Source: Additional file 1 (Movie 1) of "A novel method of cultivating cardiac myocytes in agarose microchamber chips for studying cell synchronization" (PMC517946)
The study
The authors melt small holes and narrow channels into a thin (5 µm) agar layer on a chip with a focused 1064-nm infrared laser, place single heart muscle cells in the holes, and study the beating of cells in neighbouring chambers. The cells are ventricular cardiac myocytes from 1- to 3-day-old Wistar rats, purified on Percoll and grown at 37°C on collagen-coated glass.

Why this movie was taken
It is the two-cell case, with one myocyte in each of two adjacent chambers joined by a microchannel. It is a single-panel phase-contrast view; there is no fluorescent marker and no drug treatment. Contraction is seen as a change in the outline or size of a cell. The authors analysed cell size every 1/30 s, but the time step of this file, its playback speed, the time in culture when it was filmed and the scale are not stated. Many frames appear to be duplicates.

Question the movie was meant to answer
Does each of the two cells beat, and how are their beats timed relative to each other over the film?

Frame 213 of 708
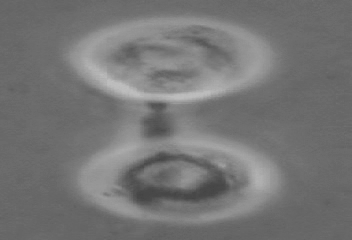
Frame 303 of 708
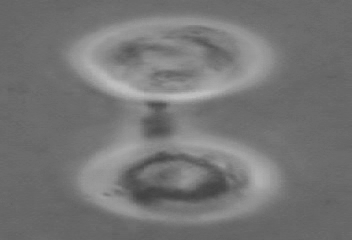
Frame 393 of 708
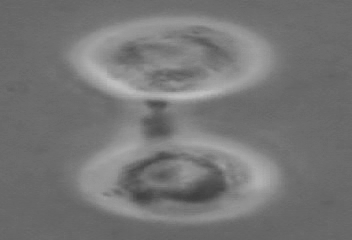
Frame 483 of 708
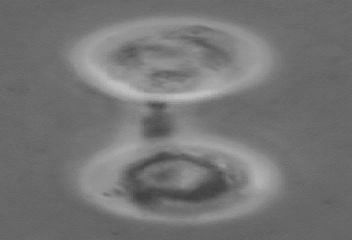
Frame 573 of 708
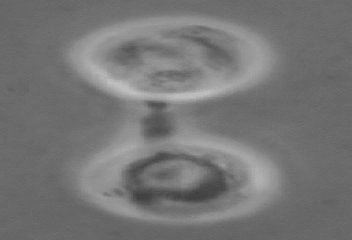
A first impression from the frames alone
Evenly spaced alternate beats just before locking suggest a common rhythm with missed responses. Seen, from the logged onsets: the partner alone near 366, the compact cell alone near 380, both near 393, both near 407. The steps are about 14, 13 and 14 file frames, matching the spacing of the later fast shared runs. Inference: the pair may already have been linked, with each cell failing to contract at one impulse, so synchrony could have begun by 366 as alternating block. Passage through antiphase under weak coupling is another reading. Another evenly spaced alternation occurs at about 134, 145 and 156. With so few beats, chance spacing remains possible.

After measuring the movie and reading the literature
Two heart cells alternate once before locking
Just before two connected heart cells began to beat together, one beat alone and then the other beat alone about half a second later, but this single near-even alternation could be chance and does not show that they already shared a rhythm.

The deciding test, voltage or calcium in the silent cell across many pairs, cannot be run on this film. It holds one transition.

Two rat heart cells sit in neighbouring agar wells joined by a channel. Early on the upper cell beats often and the lower, compact cell rarely. From frame 392 all 14 remaining beats are shared. The first reader saw the cells take turns at even steps just before this, and suggested they already shared a rhythm, each missing one impulse.

The turn-taking is real, once. Onsets are 365.3 (upper alone), 380.1 (lower alone), 392.4 (both) and 406.8 (both), giving steps of about 15, 12 and 14 frames; a second readout agrees. The lower cell shows no contraction at 365, where even a 10% beat would be visible. The upper cell at 380 is still relaxing, and a 10% beat could hide.

The inference is weaker. The log omits a nearly shared beat at 344.6/346.5, whose lag of 1.9 frames is outside the locked range of 0.2 +/- 0.4. The other alternation cited (134, 144, 156) has steps of 10-12 frames, so the step is not common. The upper cell reached a 14.9-frame interval alone. Of three solo lower beats with an upper beat on each side, only one sits evenly.

Neither the merged beats before locking nor the locked beats follow a lasting 14-frame clock (p=0.86 and 0.35). The test would have found such a clock with up to about 2 frames of jitter, less surely in the locked beats. This replaces an earlier version in a check whose null was wrong. A rhythm shared only from 366 is too short to test.

Shuffled independent trains give an equally even alternation in half of runs. The exact pattern, both steps 12-16 frames, arises in 6-13%, which leans mildly toward the reader but was tested after the fact.

In movie 2, left and right pairs drift past each other, produce two near-even alternations, and lock near frame 200 with none leading in.

Fig. 1C plots these beats, including the lone lower one. The text does not mention alternation. Delay and block between weakly joined myocytes are established.

My reading, at about 65%, is that separate or very weakly linked irregular rhythms gave one chance alternation before 1:1 beating appeared at 392. Missed responses (15%) and a phase shift caused by the beat at 380 (15%; p=0.20) are not excluded. Cause and time of coupling remain untested.

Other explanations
1. Already linked, alternating block (the reader's reading), about 15%. For: steps of 14.8 and 12.3 just before locking; 6-13% by chance. Against: no lasting common period within the power stated; only 1 of 3 solo lower beats fits; the lower cell at 365 had rested 20.7 frames and can repeat after 12.4, so refractoriness would not explain its silence (inference). The lower cell shows no contraction even at 10% size; the upper cell cannot be judged at that level. Voltage was not recorded, so not refuted.
2. Weak coupling that shifts phase, about 15%: the solo beat at 380 delayed the upper cell so that both came due at 392. For: that upper interval is 1.62 times its neighbours; the one holding 134 is 1.37 times. Against: the one holding 156 is 0.86 times; p=0.20 for the three together.
3. Intermittent conduction at 97 and 345, about 4%: 2 of 6 lower beats within 3 frames of an upper beat, p=0.42.
4. Artefact (splice, duplicates, drift, one cell pulling the other), about 1%: two readouts agree, background is flat, and Fig. 1C plots the same beats.

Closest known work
Nearest: PMC517946 (opened, read in full). Same film; Fig. 1C plots these beats and marks locking at the same place. What it leaves unsaid is only the spacing of one alternation, which I do not find convincing as new biology.
PMC12740972 (opened, passages): review of ventricular cell pairs. Delay, block and one-way block as junctional resistance rises, with subthreshold depolarisation in the silent partner. Same mechanism as the reader proposes; differs in being paced, with voltage recorded.
PMC5684290 (opened, passages): model of two coupled myocytes with refractory periods and weak phase coupling; no even alternation before locking in the passages read.
PMC3123623 (opened, passages): myocytes joined through fibroblasts lose and regain synchrony; the authors did not see this with directly connected myocytes.
PMC1164432 (opened, read in full): same group and chip; single cells fluctuate by about 50% and networks are steadier; no alternation at a transition described.
PMC8178324 (opened, passages): clusters settle on longer intervals; not about missed beats.

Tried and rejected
- Partial contraction in the silent cell: none in the lower cell at 365 (a 10% beat would show); inconclusive at that level in the upper cell at 380.
- Lasting ~14-frame clock: p=0.86 (merged) and 0.35 (locked). The control finds a simulated clock up to about 2 frames of jitter, less well for the locked train. Replaces the faulty null in a check.
- Excess near-coincident beats before locking: 2 of 6, p=0.42.
- Lengthened upper intervals around solo lower beats: 2 of 3, p=0.20.
- Repeat in movie 2: left and right sides drift at lags of about -17 to +8 frames and lock near frame 200, with no even alternation leading in.
- Limits: one transition, six lower beats before locking, odd frames only, no voltage or calcium, and tests made after the pattern was pointed out.

